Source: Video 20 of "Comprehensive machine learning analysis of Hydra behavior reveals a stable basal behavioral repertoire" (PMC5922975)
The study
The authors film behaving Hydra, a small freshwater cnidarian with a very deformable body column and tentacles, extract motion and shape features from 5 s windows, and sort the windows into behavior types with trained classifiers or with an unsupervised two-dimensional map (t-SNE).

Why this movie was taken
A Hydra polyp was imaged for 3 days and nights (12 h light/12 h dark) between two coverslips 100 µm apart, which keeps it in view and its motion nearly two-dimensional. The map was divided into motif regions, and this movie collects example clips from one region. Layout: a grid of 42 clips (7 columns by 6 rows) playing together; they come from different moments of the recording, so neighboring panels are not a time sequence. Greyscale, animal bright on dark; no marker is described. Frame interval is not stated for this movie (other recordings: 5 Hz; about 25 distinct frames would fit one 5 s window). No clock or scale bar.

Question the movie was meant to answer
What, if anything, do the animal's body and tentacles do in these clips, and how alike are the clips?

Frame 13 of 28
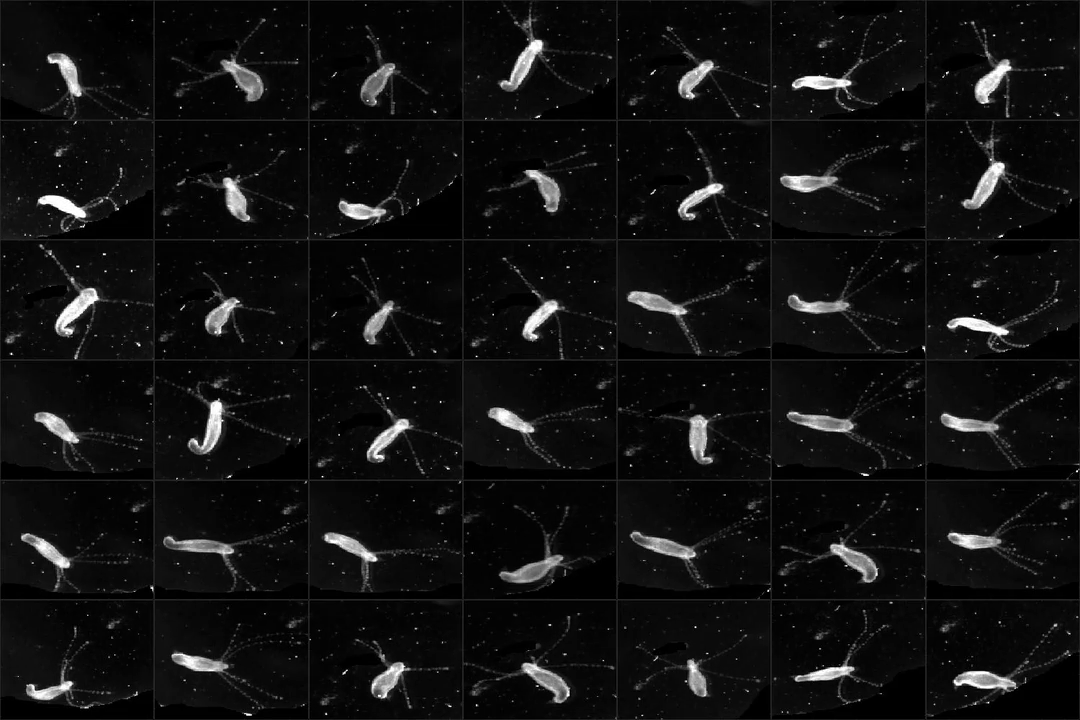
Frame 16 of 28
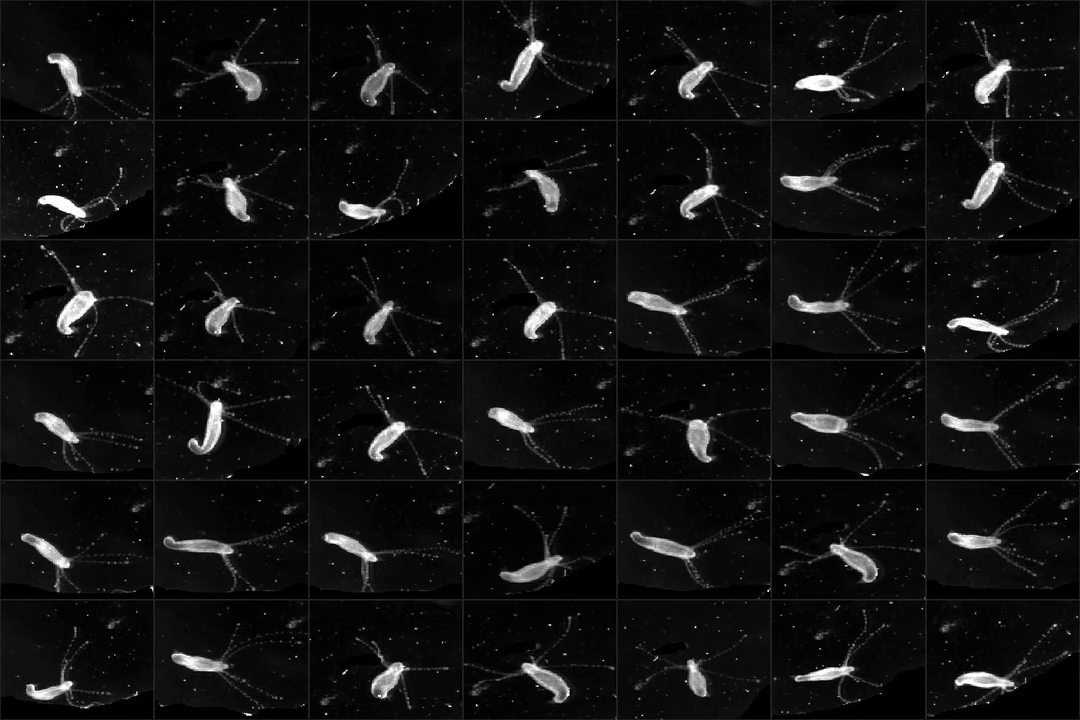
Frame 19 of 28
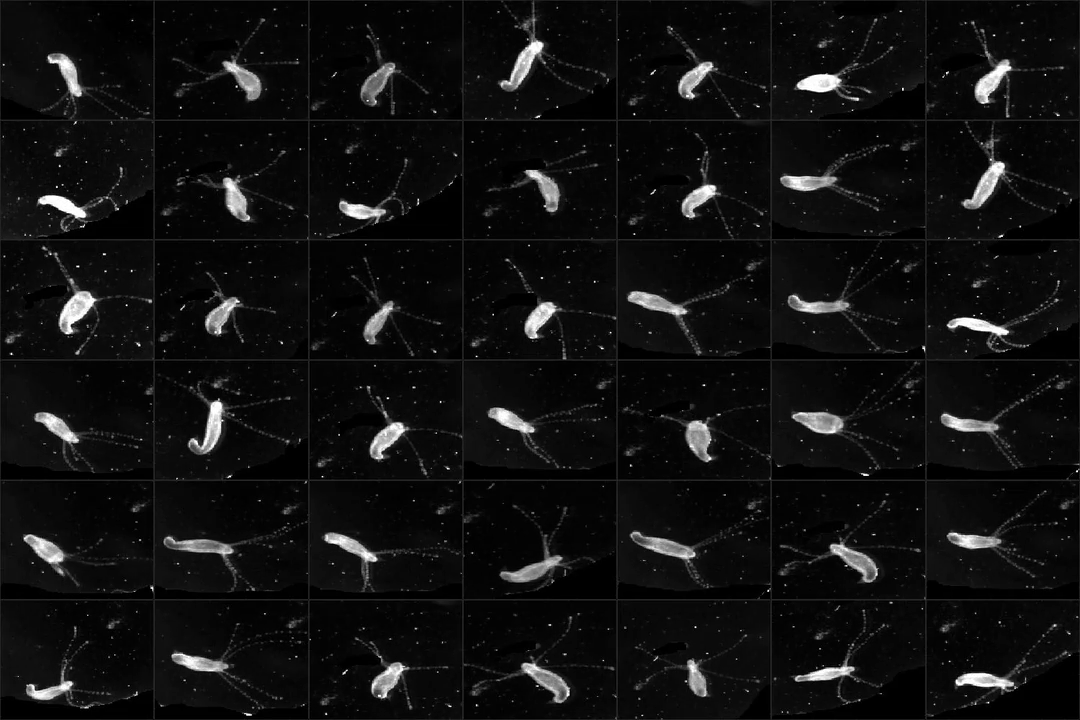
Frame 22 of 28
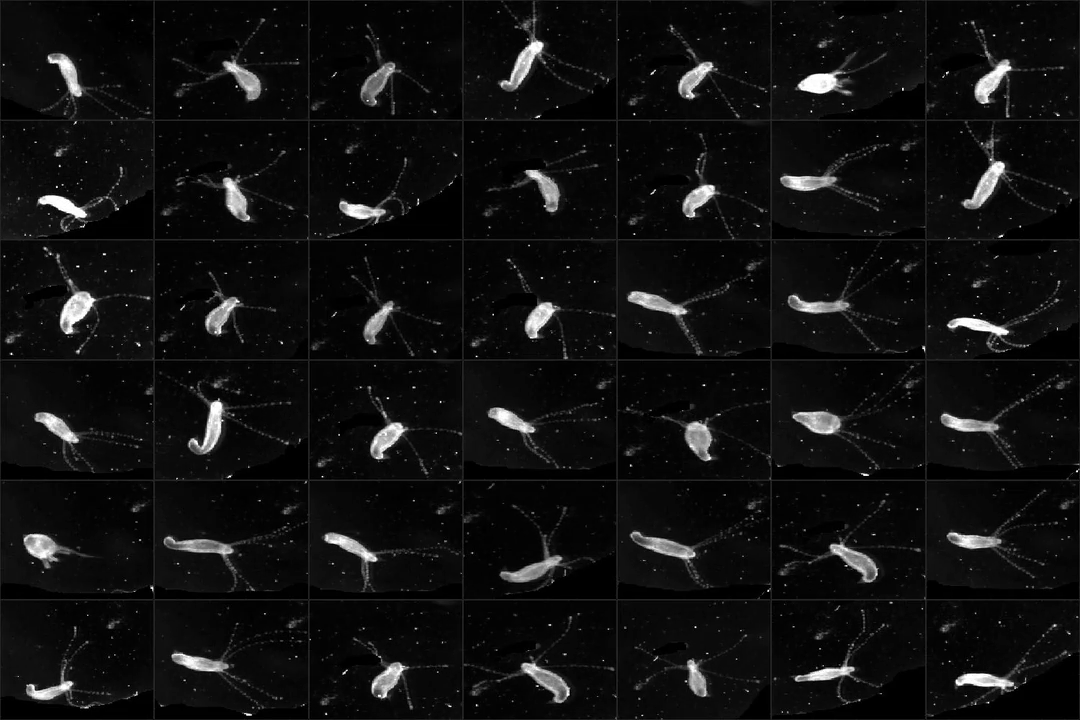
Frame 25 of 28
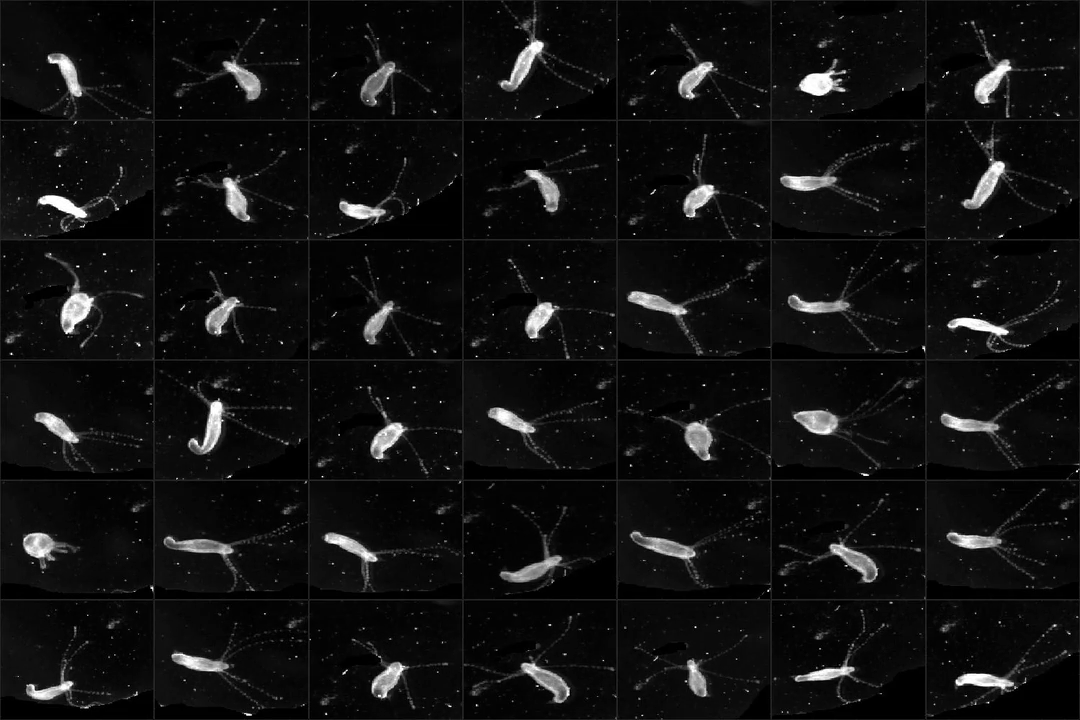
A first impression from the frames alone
Two opposite body acts share one map region, and each clip shows at most one of them. Seen: about 22 columns lose girth at constant length, about eight shorten and widen with outline area kept, and about 12 change little. I found no clip in which a narrowed column then contracts lengthwise, or the reverse. Inference: the circular-muscle and longitudinal-muscle programs may exclude each other for at least a few seconds, by inhibition between nerve nets or through mouth state. A short window and selection by similarity could produce the same pattern. The mixture also shows that the region is not one behavior.

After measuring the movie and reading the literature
Hydra squeeze and shortening share a map region
In 42 short clips grouped by a computer, a Hydra either squeezes thinner (22 clips), shortens toward a ball (8) or hardly changes (12); none clearly does one act and then the other, but clips this short and picked by similarity are expected to show none, so this is no evidence that one act blocks the other.

A Hydra has two crossed muscle layers. The outer one shortens the animal; the inner one narrows it and can drive fluid out through the mouth. The first reader saw both acts in one region of the behavior map, never together in one clip, and proposed that they exclude each other. The deciding test, intervals between the two acts in the continuous record, cannot be run on these clips.

The description largely holds. Of 42 clips, 22 squeeze, 8 contract lengthwise in exactly the panels named, and 12 change little. Squeezing bodies lose width and outline area (medians 0.85 and 0.84); contracting ones shorten to 0.62-0.75 with area about kept. No clip passed both detectors, which recognized all 176 artificial squeeze-then-contraction splices. Simultaneous acts were not testable that way. Two measurements cut against a clean split: 4 of 22 squeezes also lose 5-8% of major axis, and one contracting clip may narrow slightly first, by 1 to 9% depending on threshold.

The inference is not supported. The clips leave about 49 s after squeezes and 22 s before contractions. The paper's width trace carries roughly 90 egestion marks in 72 h by my eye, so chance predicts about 0.01 squeezes in 22 s. Contraction takes 7-8% of time in other, freely moving animals, giving at most about 0.7 contraction windows in 49 s. Seeing none is ordinary, though these rates are borrowed.

Selection also shaped the sample. The 8 contractions begin at frames 13-18; in Video 18, the contraction region, 30 onsets run from frame 1 to 17 (Levene p=0.0003). Squeeze onsets are not clustered in this way. That a window with both acts would land elsewhere in the map is inference. A naive test on the 42 clips gives p=0.001 in favor of exclusion; I set it aside because the clips are not a random sample.

Published physiology leans against inhibition. A 2024 paper citing Dupre and Yuste reports no cross-correlation between the contraction-burst and endodermal RP2 circuits, and a 2020 paper notes that both muscle layers can be coactive in sustained contractions. I could not open the 2017 original.

The source paper calls this its egestion region, notes that most 5 s windows hold one behavior, and says its method does not give transition probabilities. What remains is a caution about the label: 8 of these 42 example clips are lengthwise contractions. A gut-filling effect (p=0.056) or a short refractory period stays possible and untested.

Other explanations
1. Mutual inhibition of the circular- and longitudinal-muscle programs for seconds. For: 0 of 42 clips show clear sequential overlap. Against: chance predicts few or none; PMC10942621, citing Dupre and Yuste 2017, reports no cross-correlation between CB and RP2 activity; PMC7452734 says the two muscle layers can be coactive in sustained contractions; 4 of 22 squeezes shorten 5-8% as they narrow. About 4%.
2. Body state (filled or emptied gut) decides which act occurs. For: squeezers start plumper, aspect 0.33 against 0.27 in contraction clips (p=0.056), and end at 0.27. Against: not significant, n=8, pose confounded, several clips share a pose. About 15% as a contributor; compatible with sampling.
3. Mouth state: not resolvable at this scale; cannot tell.
4. Segmentation or display artefact. Against: low noise, mask overlays, positive control. Under 2% for the 8 contractions; the squeeze/unchanged border is uncertain by one or two clips.
5. Exclusion already broken by (5,1), or by the squeezes that also shorten. (5,1) is threshold dependent. About 15%.

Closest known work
Nearest: PMC5922975 (opened), the source. Same movie; reports egestion as radial contraction, contraction as a separate class, and mostly one behavior per 5 s window. What is left over is only the make-up of the example clips (22 squeeze, 8 contract, 12 little change), a caution about the map label.
PMC10942621 (opened, passages): citing Dupre and Yuste 2017, CB, RP1 and RP2 are non-overlapping populations with no cross-correlation of CB or RP1 with endodermal RP2. Bears on the proposed inhibition; neural rather than body-shape data.
PMC7452734 (opened, passages): links CB to contraction bursts, RP1 to elongation and RP2 to egestion; says the two muscle layers can be coactive in sustained contractions (citing Szymanski and Yuste 2019). No squeeze-to-contraction intervals in the passages read.
PMC10770230 (opened, passages): review that lists both behaviors; nothing on exclusion in the passages read.
PMC13004499 (opened, passages): nothing relevant found.
Dupre and Yuste 2017 was not read; PMC5423359, a number tried from memory, was not in the open collection.

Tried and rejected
- Hypergeometric independence test (p=0.001): goes against my reading at face value; set aside because clips are selected by motion similarity and the sample fractions are not event rates.
- Panel (5,1) as a clear counterexample: threshold dependent.
- The 4 of 22 squeezes with a shorter major axis as true double acts: not established; pose and mask-end effects not separated.
- Start-shape difference: suggestive only, p=0.056 for aspect, 0.42 for area.
- Automated calls in Videos 15 and 19: not relied on.
- Blind detector: rejected for a squeeze followed by a contraction (176 of 176 splices); the reverse order and simultaneous acts were not tested.

